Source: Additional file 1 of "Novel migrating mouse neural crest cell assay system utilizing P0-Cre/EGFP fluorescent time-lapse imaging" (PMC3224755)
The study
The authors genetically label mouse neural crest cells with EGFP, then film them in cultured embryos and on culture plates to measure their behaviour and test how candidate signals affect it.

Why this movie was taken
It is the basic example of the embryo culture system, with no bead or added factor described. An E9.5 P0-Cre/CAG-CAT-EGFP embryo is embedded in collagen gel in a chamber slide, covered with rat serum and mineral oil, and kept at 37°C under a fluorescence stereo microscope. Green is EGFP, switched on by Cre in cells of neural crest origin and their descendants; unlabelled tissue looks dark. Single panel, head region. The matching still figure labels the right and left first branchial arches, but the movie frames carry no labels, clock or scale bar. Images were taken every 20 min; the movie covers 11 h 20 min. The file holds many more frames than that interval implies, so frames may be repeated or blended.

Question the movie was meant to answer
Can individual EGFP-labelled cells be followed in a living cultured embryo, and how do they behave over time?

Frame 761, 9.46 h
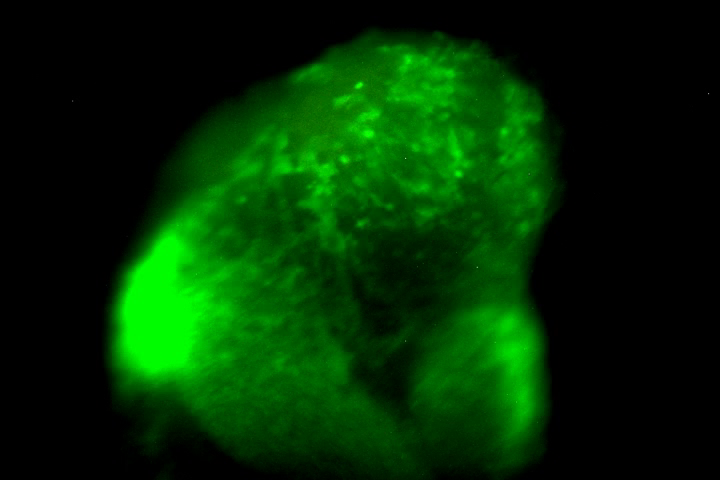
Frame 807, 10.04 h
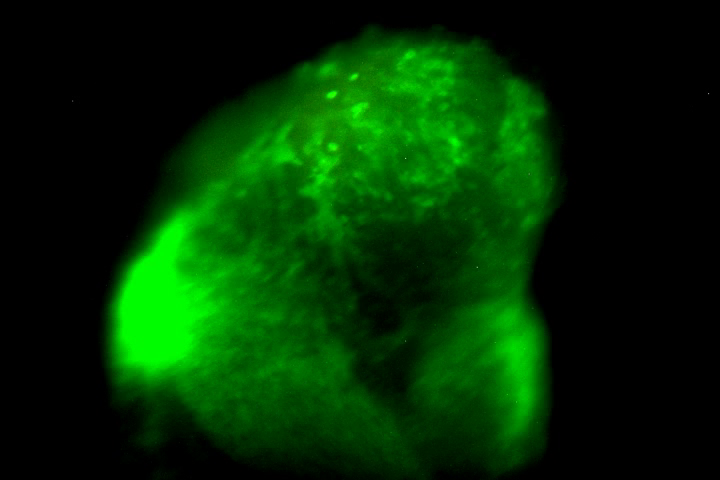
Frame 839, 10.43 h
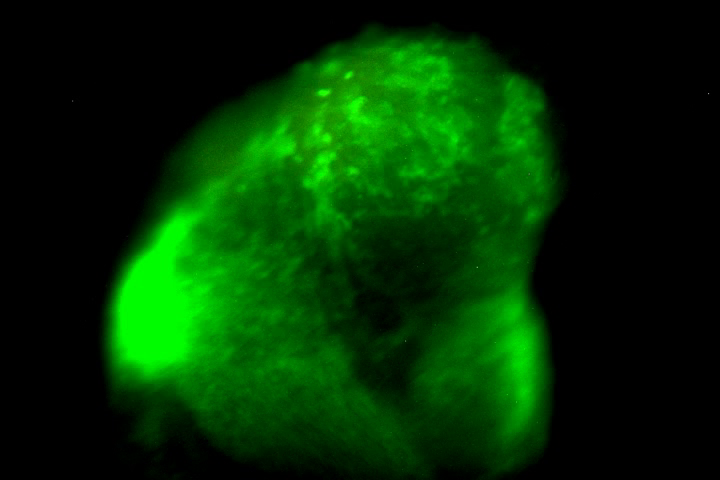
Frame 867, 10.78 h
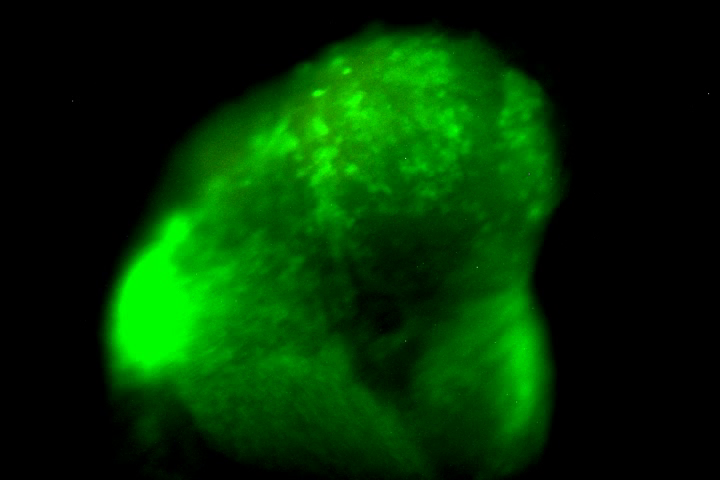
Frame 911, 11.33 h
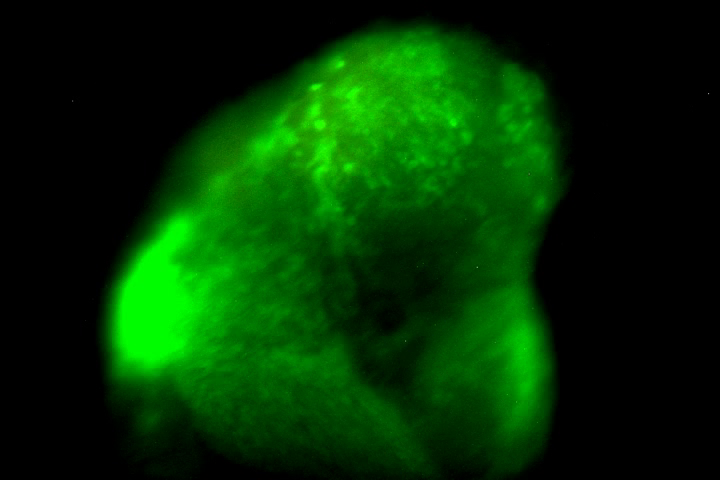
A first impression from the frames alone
The brighter arch divides into two visibly different domains along a sharp border. Seen: from about 9.4 h, and clearly by 10.4-11.33 h, a fairly sharp border crosses the arch. Above it the tissue shows slanting strands; below it is a smoother lobe that slopes to the midline. At 0 h the arch looks like one mass apart from the saturated area. The notes say the arches hold their shape and do not describe this border. Established: the first arch forms maxillary and mandibular prominences around E9.5-E10.5. Inference: the border may be the emerging maxillary-mandibular cleft, so culture may support some morphogenesis. Rotation that makes two layers overlap in projection would look similar.

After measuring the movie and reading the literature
No new border shown in the jaw arch
In one film of one mouse embryo, the jaw arch looks divided late on, but measurements find no sharp new line across it, and the arch was already brighter above than below, with a side notch, in the first frame.

First, what failed. The decisive tests of jaw identity, brightfield or Dlx5/6 staining of this embryo, cannot be run. The test that could be run, tracing the late line back to the first image, came out against my earlier claim that it was the same tissue as an initial bright/dim transition: 1 of 6 points landed within 10 px of it, no better than 6 of 30 on parallel control lines. I withdraw that claim.

What remains is narrower and concerns one arch in one embryo. The late appearance is partly real: a streaky upper field, a faint bright band and a smoother lower lobe can be seen. The crisp part is the lobe's medial rim against the dark midline. Across the arch, late brightness is graded and the steepest row wanders between columns, though that detector was also poor in the first image. 

The arch was not one uniform mass at the start. Its upper part was about twice as bright as its lower part (149 against 70), and a lateral notch 11 px deep was already present. Along the tracked line the brightness ratio falls from 1.37 to 1.05 over seven sampled times. On the other side, a line 20 px higher goes from 1.24 to 0.87, so a weak ridge does emerge, and one of two texture measurements shows more ordered strands above than below at the end.

The arch deforms. In images 20-40 its upper part moves up and its lower part down. A ramp describes this better in two of four column-windows and a step in the other two, at different rows. That leaves stretching, turning and local separation all possible, but shows no fixed groove.

My reading, at about 60 %, is that an already uneven, notched arch looks divided later as glare shrinks and the view changes. The cause is inferred. Overlap after rotation is about 20 %, a real cleft about 12 %.

The second movie does not show a border emerging (0 of 1); its side view shows an arch constriction from frame 1, but it carries a bead. The source paper's movie and tracking sections do not mention a border, and Figs 1-5 do not mark one. The nearest published work opened, PMC6461694, already live-images regional shaping of the mandibular arch at this stage; nothing here is established as new.

Timing caution: 61 distinct images make 20 h at 20 min, and Fig. 2B appears by eye to start near image 26, so the supplied clock probably understates times.

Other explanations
(1) Layers overlapping after rotation, about 20 %. For: large change in head outline and a crisp lower-lobe rim. Against: texture stays trackable across the line (image-to-image correlations about 0.7-0.9) with no slip at one fixed row. No depth data, so not excluded. 
(2) Real maxillary-mandibular cleft or waist sharpening, about 12 %. For: upper and lower parts move apart in images 20-40, a step at x=300/y=352, the late inversion. Against: no dark groove seen, falling contrast along the line, notch and unevenness at frame 1, step row not stable. 
(3) Repeated frames or compression, about 3 %. 61 distinct images, none a simple blend of its neighbours (59 of 59 residual ratios 0.52-0.79). 
Remaining 5 %: other.

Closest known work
PMC6461694 (opened at passages), nearest: mouse mandibular arch by OPT and live imaging; it changes from a rod to a narrow waist and bulbous distal end between about E9.0 and E9.75, with proximodistal elongation. Same: organ, stage, regional shape change and strain. Differs: cell resolution, 2-3 h sessions, no maxillary-mandibular border in projection. 
PMC5831778 (opened at passages): review; the first arch becomes segregated into maxillary and mandibular prominences. 
PMC4193393 (opened at passages): Dlx5/6 transcripts restricted to mandibular crest, the marker test needed. 
PMC2634972 (abstract only): crest-mesoderm boundary, a different one. 
Left as new: nothing established.

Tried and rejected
Withdrawn: the claim that the late border traces back to the initial bright/dim transition. With controls it did no better than parallel lines (1 of 6 v 6 of 30). Strongest-step line search: dominated by the arch outline. Steepest-row search: incoherent late, but also poor at image 0. Strand coherence: the two bandings disagree. Step v ramp motion: split 2 of 4. Late notch depth: disturbed by glow outside the outline. Counting images in the second movie: no clean jumps.

